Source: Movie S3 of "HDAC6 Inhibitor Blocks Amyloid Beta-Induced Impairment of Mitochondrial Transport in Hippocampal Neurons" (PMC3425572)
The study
The authors culture hippocampal neurons from embryonic day 18 rats in microfluidic chambers that separate axons from cell bodies. They film mitochondria in the axons with or without amyloid beta (Aβ) and with or without Tubastatin A, an inhibitor of the tubulin deacetylase HDAC6, and measure mitochondrial velocity, motility and length.

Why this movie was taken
It is the Aβ-only condition in a set of four (control, Tubastatin A, Aβ, both). Neurons were transfected at 7 days in culture with pDsRed2-Mito, which labels mitochondria red; 24 h later Aβ 1–42 (2 µM) was added for 24 h. Single panel: a stretch of axon in a microgroove, running across the frame; the axon itself is not labelled. Which side faces the cell body is not marked on the frames; the paper's kymographs are described as running from proximal to distal. Images were taken about every 1 s for about 2 min on a widefield microscope with a CCD camera; the printed clock reads minutes:seconds. Scale bar 10 µm.

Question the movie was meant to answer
Which mitochondria, if any, move along the axon of an Aβ-treated neuron during the recording, in which direction, and how fast and how far?

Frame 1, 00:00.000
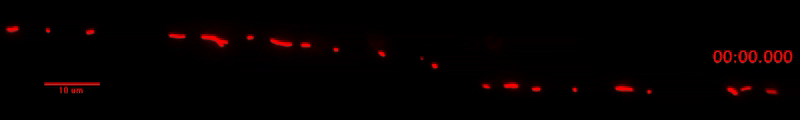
The axon of this hippocampal neuron carries its mitochondria as separate organelles strung along a microtubule track, and pDsRed2-Mito shows just over twenty of them over roughly 140 µm, their line tracing the unlabelled axon. They supply ATP and buffer calcium far from the cell body. In axons generally, kinesin-1, coupled through Miro and TRAK adaptors, carries mitochondria outward and dynein brings them back, with frequent pauses and changes of direction, while many stay docked, partly through syntaphilin (PMC8077471). Moving ones typically travel at about 0.25–1 µm per second, so two minutes is enough to see long runs. Other work suggests that acetylated α-tubulin favours motor binding; HDAC6 removes that acetylation, hence the Tubastatin A arms. This recording asks how much transport remains after 24 h of Aβ alone.

At the start, the mitochondria range from dots of about 1 µm or less to rods of 3–4 µm, with stretches over 10 µm long holding none. One forked cluster, about 5 µm long, could be one branched mitochondrion or two or more overlapping ones, perhaps one passing another. Many are short, which would fit Aβ-induced fission, but small axonal mitochondria are also normal, and without the control this cannot be attributed to Aβ. One frame cannot separate docked from moving organelles, and the direction of the cell body is unmarked.

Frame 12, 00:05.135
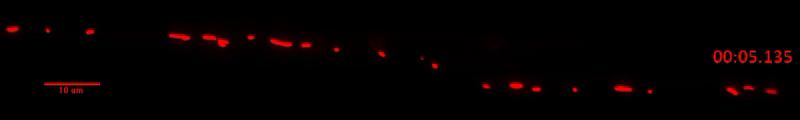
One small mitochondrion is travelling along the axon while most of its neighbours stay put, so motor-driven transport persists after 24 h of Aβ. It probably starts as the bridge between the two parts of the forked cluster, which fades within 2 s, then emerges as a separate piece of about 1.5 µm by 4.1 s, crosses the gap and overlaps the end of the next rod by 5.1 s. Outside the cluster it moves at about 1.3 µm/s, rising to nearly 1.8 µm/s in the last second, and if it began at the bridge it has covered just over 5 µm. That is too fast and directed for diffusion. Because the cell body is unmarked, kinesin and dynein cannot be told apart.

The cluster separates into a rod and a bulkier body once the traveller leaves, favouring overlapping organelles over one branched mitochondrion, though fission is not excluded. Its contact with the next rod could be passing or fusion.

Farther along, one rod shifts about 1 µm the opposite way in the last second, and a dot beside the cluster wobbles back and forth by about half a micrometre. The others are probably docked.

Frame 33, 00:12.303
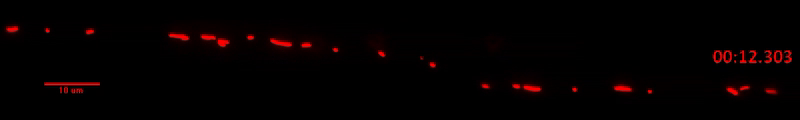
A mitochondrion separates from a compact body farther along the axon and moves to its neighbour, opposite to the first traveller's initial run. It slides out from 6 s and reaches the neighbour by 8.2 s, advancing over 1.5 µm at just under 1 µm/s, which fits motor-driven transport. It then slows and wavers, and by 12.3 s a clear gap separates a 1.4 µm remnant from a combined body just over 3 µm long. Two overlapping organelles coming apart would explain this, but so would fission followed by docking or fusion. Overlap alone cannot show fusion.

The first traveller has stalled at the rod it reached. It detaches visibly at 7.2 s and again at 9.2 s, shifts back and forth by up to about 1 µm, and overlaps the rod again by 12.3 s. The separations argue against fusion at the first contact. Opposing motors or a local tether probably hold it there.

Nearer the axon's other end, a 2 µm mitochondrion creeps about 0.7 µm toward a bulkier neighbour, in the first traveller's direction and far more slowly. Most others remain in place, so the transport seen so far is brief runs between pauses. Without the control, this cannot be attributed to Aβ.

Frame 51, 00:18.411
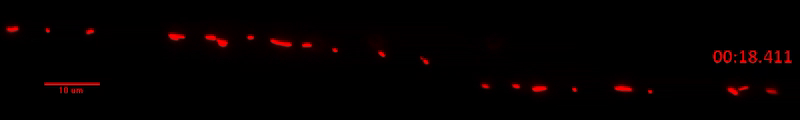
Transport continues in both directions as short, slow shifts, with mitochondria sliding past one another rather than making long runs. The combined body farther along the axon advances in the second traveller's direction: its rear edge gains about 1.5 µm and its front about 1 µm in 6 s. It shortens from about 3.2 to 2.4 µm, then lengthens again as its front moves ahead. That is what one mitochondrion sliding over another would produce, though a single organelle changing shape is possible. The remnant stays behind, wobbling by about half a micrometre.

The first traveller is no longer held at the rod's end. It slides onto the rod in its original direction, its bulge shifting just over 1 µm in the first second and about half a micrometre more by 18.4 s, which favours passing over fusion, though neither is settled.

One of a pair of dots mid-axon moves that same way, about 1.4 µm in all. It drifts until 16.4 s, then covers nearly 1 µm in 2 s and meets its smaller, stationary neighbour, as if motors had engaged. Most others remain in place.

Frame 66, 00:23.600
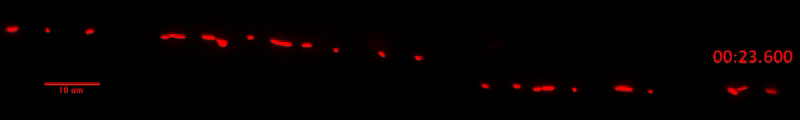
The first traveller probably resumes its run after being held up at the stationary rod. Between 22.5 and 23.6 s a small mitochondrion protrudes about 1.4 µm beyond the rod's far end, as the bulge that had crept along it disappears. That is again over 1 µm/s, as if motors had overcome an obstacle or tether, and strengthens the case for passing over fusion, although the two still touch.

Sliding also fits the second traveller. Its combined body lengthens from about 2.6 to 4 µm as its front advances at roughly 0.3 µm/s in its usual direction, then by 22.5 s narrows into a 1.4 µm rear piece and a longer front piece. The rear piece now matches the original neighbour in place and length, so the second traveller may have slid past it. Fission is not excluded.

The mid-axon dot merges in outline with its neighbour, then extends past that spot, about 1 µm in all, in the first traveller's direction. In the forked cluster, the rod's end also shifts that way, then slips back slightly. Near the axon's other end, the 2 µm mitochondrion completes its slow approach, overlaps the bulkier body most fully at about 22 s and starts to draw back. Most others stay put.

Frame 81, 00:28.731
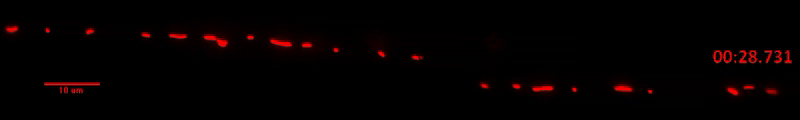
The first traveller has broken free of the rod and is now making a sustained run, the longest since its initial one. By 24.6 s a clear gap separates them, and it keeps advancing in its original direction, about 3.4 µm in 5 s at a steady 0.65–0.7 µm/s, slower than its first run. It is still about 1.5 µm long, its size before contact, and the rod stays in place, so passing is now much better supported than fusion. Steady motion without reversal suggests that one motor type is in control.

Nearer the axon's other end, a small mitochondrion parts from a bulkier body and shifts about 1 µm the opposite way within a second, then stops. That could be a brief motor-driven step between overlapping organelles, although fission is possible.

The second traveller's combined body makes no further progress. In the last second, the mid-axon dot edges about half a micrometre farther in the first traveller's direction, leaving a faint trailing end that may be its stationary neighbour. Most others remain in place.

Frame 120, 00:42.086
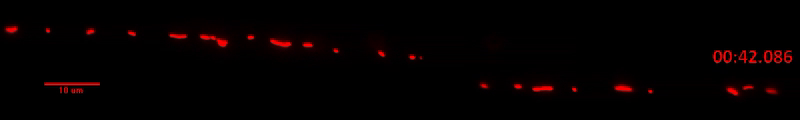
The first traveller's sustained run ends, and it returns to stop-and-go movement. It advances about 2 µm by 30.8 s, at roughly 1 µm/s, then slips back by 0.7–1 µm over the next five seconds and hovers until 40 s. By 42.1 s it has gained about 1.1 µm in its original direction. It pauses in open axon, so contact with another mitochondrion is not needed to stop it. The slip backward suggests opposing motors or elastic recoil from a tether, and weakens my idea that one motor type held lasting control.

The mid-axon dot shuttles repeatedly: it leaves its tiny neighbour by nearly 1 µm at 29.8 and 32.8 s, returns to contact in between and again by 37 s, and has shifted away once more by 38 s. The neighbour stays put and distinct, which argues against fusion.

In the forked cluster, the rod extends slightly in the first traveller's direction and narrows partway along. Two organelles sliding apart or a constriction could explain this. Most others, including the second traveller's combined body, show no net movement.

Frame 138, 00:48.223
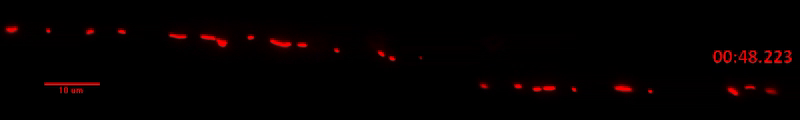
The mid-axon dot changes from shuttling to a directed run, leaving its tiny neighbour for good over this interval. From 43.1 s it covers about 2.4 µm in 2 s, roughly 1.2 µm/s, in the first traveller's direction. It then slows and stops beside the next stationary mitochondrion, about 3.7 µm from its start. Its earlier back-and-forth was probably a balance of opposing motors or a tether that has now given way. A crowded or docking site could explain the stop.

The first traveller slips back about 1 µm within a second, then reverses and advances about 3 µm in 5 s at nearly 0.6 µm/s, so it again resumes its original course after a setback. A short mitochondrion near the long mid-axon rod also creeps that way, about 1 µm, mostly in the last 2 s.

The second traveller's combined body resolves into two pieces as its front edges slightly ahead, consistent with sliding apart, though fission remains possible. Most others stay put.

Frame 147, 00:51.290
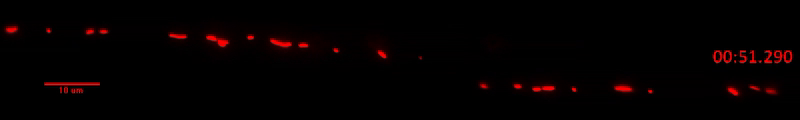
The first traveller makes its fastest steady run since leaving the rod. It covers about 3.3 µm in 3 s in its original direction without slipping back, and speeds up from about 0.8 to 1.3 µm/s. That suggests the opposing motors or tether behind its earlier reversals have let go. By 51.3 s it lies about 1 µm from the next stationary mitochondrion, which has not moved.

The mid-axon dot's stop was only a pause. It stays beside its neighbour until about 49 s, then covers roughly 1.5 µm, mostly in the last second, and the two outlines merge. Given the earlier passings, overlap is likelier than fusion.

In the forked cluster, the rod's free end draws back about 1 µm toward the bulky body within a second, undoing its earlier extension. It probably slid back over its neighbour, although shortening is possible. Near the axon's other end, the small mitochondrion that left a bulkier body moves nearly 1 µm farther away. Most others stay put.

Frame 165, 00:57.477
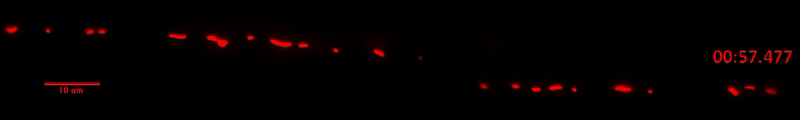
The first traveller's fast run ends at the stationary mitochondrion ahead, and it reverses instead of passing. It overlaps that organelle by 52.3 s, and their combined outline is shortest at 53.4 s. It then re-emerges on the side it came from, backing out about 2 µm in 2 s before creeping forward by over half a micrometre. Backing out at roughly 1 µm/s fits opposing motors taking over, though tether recoil is possible, so my suggestion that these had let go now looks wrong. The stationary organelle keeps its place, and the clean separation favours overlap over fusion.

Farther along, the front piece of the second traveller's combined body pulls clear. It stays put until 54.4 s, then moves about 1.4 µm in its usual direction in 3 s, reaching about 0.7 µm/s and opening a 1.6 µm gap. It keeps its length of just over 2 µm while the rear piece stays fixed, so two organelles sliding apart remains likeliest, although earlier fission is not excluded.

The small mitochondrion near the axon's other end wavers, then steps back about 1 µm in the last 2 s, cancelling its recent advance, so its movement too is reversible. The mid-axon dot's merged body shifts about half a micrometre in the first traveller's direction in the last second. Most others remain docked.

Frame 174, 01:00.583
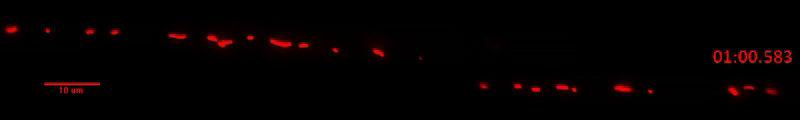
The first traveller's reversal becomes a sustained run back toward the rod it once passed. It retreats about 2.2 µm in 3 s, at roughly 0.7 to 1 µm/s before slowing in the last second. The stationary mitochondrion it overlapped stays in place, with a widening gap between them. A tether's recoil should die away quickly, yet this run follows a pause and a small forward step. It therefore strengthens the case for opposing motors, though the cell body's side is still unknown.

The front piece of the second traveller's combined body also keeps moving, about 1.1 µm in its usual direction in two brief steps separated by a one-second pause, and is now less than 1 µm from a stationary dot. The rear piece remains fixed.

In the forked cluster, the bulky body extends a narrow projection nearly 1 µm in that same direction. It could be an overlapped organelle sliding out or a tubule being pulled. Most others, including the mid-axon dot's merged body, show no net movement.

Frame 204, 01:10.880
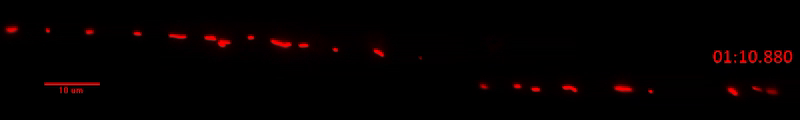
The first traveller's return has become a directed run, now about 8 µm net from where it turned. It covers about 4.1 µm in 10 s without visible reversal, slowing from about 0.4 to 0.2 µm/s before speeding up to about 0.8 µm/s in the last 2 s. Elastic recoil would not accelerate again so late, so opposing motors are now clearly favoured over a tether; the slow stretch may reflect drag or competing motors.

Two other mitochondria move the same way. The front piece of the second traveller's combined body creeps, touches the stationary dot by about 67 s, then slides about 0.7 µm farther onto it within a second near 69 s, probably by overlap. Near the axon's other end, the small mitochondrion that left a bulkier body stays put until 66.8 s, then shifts about 1.5 µm and stops just under 1 µm short of its neighbour on the far side. Axonal microtubules normally share one polarity, so all three probably use the same motor type.

The forked cluster's projection only fluctuates, and most others remain docked.

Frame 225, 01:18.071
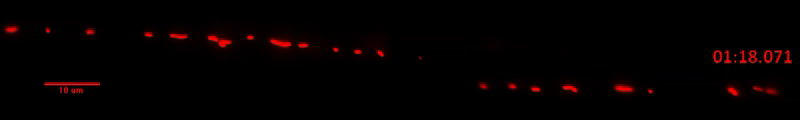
The mid-axon dot has probably passed its stationary neighbour and resumed its run in the first traveller's original direction. The merged body's leading edge creeps about 1 µm over 5 s and the body pinches into two. The front piece, just over 1 µm long, then covers about 2.5 µm in the last 2 s, while the rear piece keeps its place. That 1.2 µm/s matches the dot's earlier run, as if it was held during overlap and then released to the same motors. The clean parting favours passing, although brief fusion followed by fission, or the neighbour leaving in the dot's place, is possible.

The first traveller hesitates until about 75 s, then resumes its return at roughly 0.4 µm/s, nearly 2 µm in all, and is now about 3 µm from the rod. The remnant that the second traveller left behind steps nearly 1 µm in the dot's direction within a second, then stops. Both directions of transport therefore remain active together. Most others stay put.

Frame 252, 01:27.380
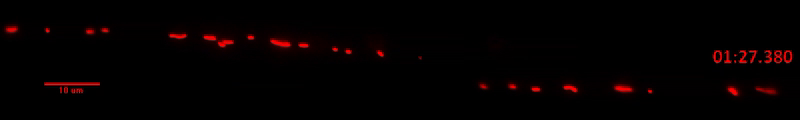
The first traveller reverses again, abandoning its return about 3 µm short of the rod and running back in its original direction. It covers over 7.5 µm in 9 s: about 0.65 µm/s until 82 s, averaging 1.4 µm/s and peaking near 1.9 until 84.3 s, then slowing to about 0.7 µm/s. It ends about 1.4 µm from the stationary mitochondrion where it turned before. It turned in open axon, so an obstacle was not needed. Long runs both ways by one organelle fit opposing motors on the same cargo taking turns, and most of the last 35 s of travel has cancelled out.

The mid-axon dot moves about 1.4 µm the same way, mostly in the first second, then halts about 1.3 µm short of the next stationary dot, so its run has ended without contact.

In the forked cluster, the rod again slides just over 1 µm that way, then slips back slightly. Near the axon's other end, the small mitochondrion and its neighbour merge in outline by 81 s, probably by overlap. Most others stay put.

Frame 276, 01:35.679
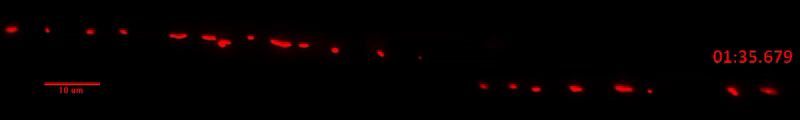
The first traveller reverses yet again, this time about 1.4 µm short of the stationary mitochondrion, so contact is not needed to turn it. It heads back toward the rod, covering about 2.2 µm by 91.5 s, pauses, slips back about 0.7 µm, then gains about 1.7 µm in the last 2 s. Repeated switching within seconds yields only about 3.2 µm net and fits opposing motors on one cargo. In vitro, TRAK complexes driven by dynein exclude kinesin, avoiding a tug-of-war (PMC10011603), so alternation may be likelier than constant competition.

The mid-axon dot stays halted until about 93 s, then crosses to the next stationary dot at about 1 µm/s in its usual direction. The two now form one brighter outline, probably by overlap. Its stop was a pause, as before.

The second traveller's front piece and the dot it overlaps, together about 2.3 µm, creep about 1 µm in its usual direction, as its trailing part slides over the dot. Near the axon's other end, the small mitochondrion starts moving that way too, drawing nearly 1 µm farther over its neighbour in the last 2 s as their shared signal brightens. The forked cluster's projection, longest at 88.4 s, draws back nearly 1 µm by 89.5 s. Most others stay docked.

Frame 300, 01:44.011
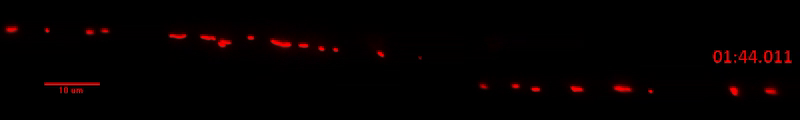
The first traveller changes direction again, which strengthens the case for opposing motors sharing one cargo. It continues toward the rod at about 0.6 µm/s, gaining 1.9 µm by 98.8 s. A second later it has turned in open axon, and it runs about 5 µm in its original direction in 4 s, starting near 1.8 µm/s and averaging 1.2 µm/s. It is now just over 1 µm from the stationary mitochondrion where it turned before. Runs in its original direction are often faster than its returns, perhaps because that motor team engages more fully, but neither team can be named.

The mid-axon dot again seems to pass a stationary neighbour. The merged outline splits at 97.8 s, and by 98.8 s the front piece leads the neighbour by a 1.3 µm gap, then nearly stops. This parting supports overlap, though fusion followed by fission, or the neighbour leaving instead, is not excluded.

Near the axon's other end, the small mitochondrion slides another 0.7 µm over its neighbour by 99 s, forming one short, brighter body. Their total signal is almost unchanged, as overlap or fusion would give. In the forked cluster, the rod narrows into two parts, probably overlapping organelles sliding slightly apart. Most others stay docked.

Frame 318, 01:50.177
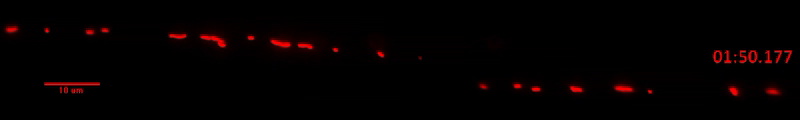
The first traveller still switches direction without gaining ground. It backs away from the stationary mitochondrion toward the rod by about 1 µm by 106.1 s, returns about 1.5 µm by 108.1 s, then hovers almost where it began. As before, this fits opposing motors alternating on one cargo, though over so short a distance a local tether could contribute. It shows how an organelle can be motile yet deliver nothing.

The mid-axon dot leaves its pause after 105 s and resumes its usual course, accelerating from about 0.6 to 1 µm/s, and joins the short mitochondrion beside the long rod by 108.1 s. It then stays there. Its earlier partings favour overlap, but fusion cannot be excluded.

The second traveller's remnant slips back to where it was before its earlier step, gaining about 0.4 µm in the first second. In the forked cluster, the bulky body's projection disappears in the last second as signal bridges the gap to the rod. An overlapped organelle probably slid more than 1 µm in the first traveller's original direction, although a retracting tubule is possible. Most others stay docked.

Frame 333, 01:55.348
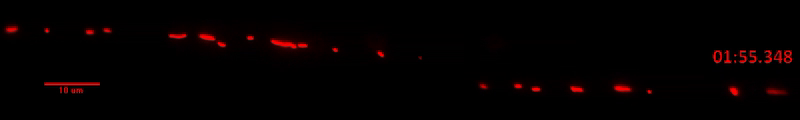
The mid-axon dot has probably passed the short mitochondrion and reached the long rod, still in the first traveller's original direction. The merged body's rear edge draws in by nearly 1 µm in the first second. By 113.3 s a small piece bridges to the rod, and by 114.3 s it has parted from the short mitochondrion and extends the rod's end by about 1 µm. That is roughly 2.7 µm in 3 s, a motor-driven speed, and the parting favours overlap over lasting fusion. It then stalls against the rod.

In the forked cluster, the material that bridged the gap joins the rod and leaves the bulky body smaller, which favours a sliding organelle over a retracting tubule. The rod's far end then extends nearly 1 µm the same way.

At the axon's other end, the body formed where the small mitochondrion overlapped its neighbour lengthens by about 1 µm in the opposite direction and dims. That is what the small mitochondrion sliding out on the far side would give, although one organelle being stretched is possible. The first traveller barely moves, and most others stay docked.

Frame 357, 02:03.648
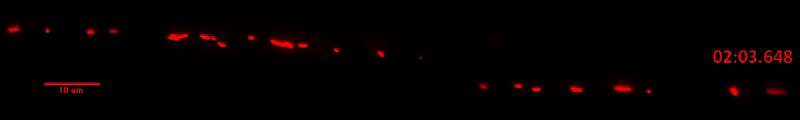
A second small mitochondrion leaves the forked cluster and follows the first traveller's opening route, in the same direction. It slides out from the rod's far end, appears as a separate piece of nearly 2 µm by 117.4 s, touches the next rod by 118.5 s and lies on it by 119.5 s, about 4 µm at 1 µm/s. It stalls there for about 2 s, then advances roughly another 1 µm along the stationary rod by 123.6 s. The cluster's rod remains behind, so this is probably the organelle that bridged from the bulky body, now passing through the cluster. Fission from the rod is not excluded. Overlap with the next rod again seems to slow a cargo without stopping it.

The first traveller retreats toward that rod by about 1.1 µm, at only about 0.15 µm/s, perhaps because opposing motors are nearly balanced. The mid-axon dot edges about half a micrometre farther onto the long rod, shortening their joint outline. Most others stay docked, so after two minutes transport still rests on a few small, intermittently moving mitochondria; one axon cannot show whether Aβ caused this.

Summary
This axon's mitochondria form a mostly docked population with a few motor-driven members. Kinesin and dynein normally supply such transport, while anchors keep other mitochondria in place for local energy supply and calcium buffering. After 24 h of Aβ, one small mitochondrion leaves the forked cluster by 5 s, stalls at a rod, passes it by about 24 s and runs on until 52 s. It then shuttles through several reversals until the end. A mid-axon dot shuttles first, begins directed travel at about 43 s, and moves in stages past several neighbours to the long rod by 114 s. Two others move mainly the opposite way: the second traveller, from 6 s until it overlaps a dot near 67 s, with a slow creep across it until 96 s, and a small mitochondrion near the far end. That one first creeps backward, then advances in steps near 24, 50, 67 and 95 s, losing the second again by 57 s. A second organelle leaves the cluster after 115 s. Repeated separations make passing likelier than lasting fusion. Most others stay put.

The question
The movie answers this partly. About five of some twenty mitochondria make clear net moves, in both directions along the axon. The first traveller reaches about 18 µm beyond where it emerged from the cluster and ends about 15 µm beyond it; the mid-axon dot gains about 25 µm and the late cluster mitochondrion about 6 µm, all one way. The second traveller gains about 10–11 µm and the far-end mitochondrion about 4 µm the other way. Runs are mostly 0.4–1.4 µm/s, with peaks near 1.9, separated by pauses. Frames at 28.7, 57.5, 95.7 and 123.6 s show the main displacements. Identities through overlaps are inferred. Anterograde and retrograde cannot be assigned. In the study's control movie one mitochondrion covers about 65 µm in two minutes and several others make long runs, so travel here is shorter, but one axon each cannot show Aβ's effect.

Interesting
1. The first traveller reverses repeatedly near the same stationary mitochondrion (about 53, 57, 88, 104 and 108 s), with overlap only the first time. A microtubule end or local docking signal could bias motor switching there. The reversals are certain and the cause is a guess. Imaging EB3 and microtubules alongside mitochondria, with acute dynein or kinesin-1 inhibition, would test it.

2. Movers stall at stationary mitochondria, then continue at about their earlier speed. Crowding or brief tethering could slow cargo without capturing it; in vitro, syntaphilin stalls both kinesin- and dynein-driven motion (PMC10011603). I am fairly confident of passing, but in fly axons stationary mitochondria regain bleached signal as moving ones pass (PMC4705540), so brief fusion remains possible. Photoconverting single mitochondria would reveal any exchange of contents, and syntaphilin knockdown would test tethering.

3. Clear long-range movers are about 2.3 µm or shorter, while the long rods stay docked. Small organelles may have fewer anchors or less drag; in fly motor axons stationary mitochondria average about 77% larger than moving ones (PMC4705540). Confidence is low here, with few movers and overlaps obscuring length. Comparing length with motility across many control and Aβ axons, with and without Drp1 inhibition, would test it.

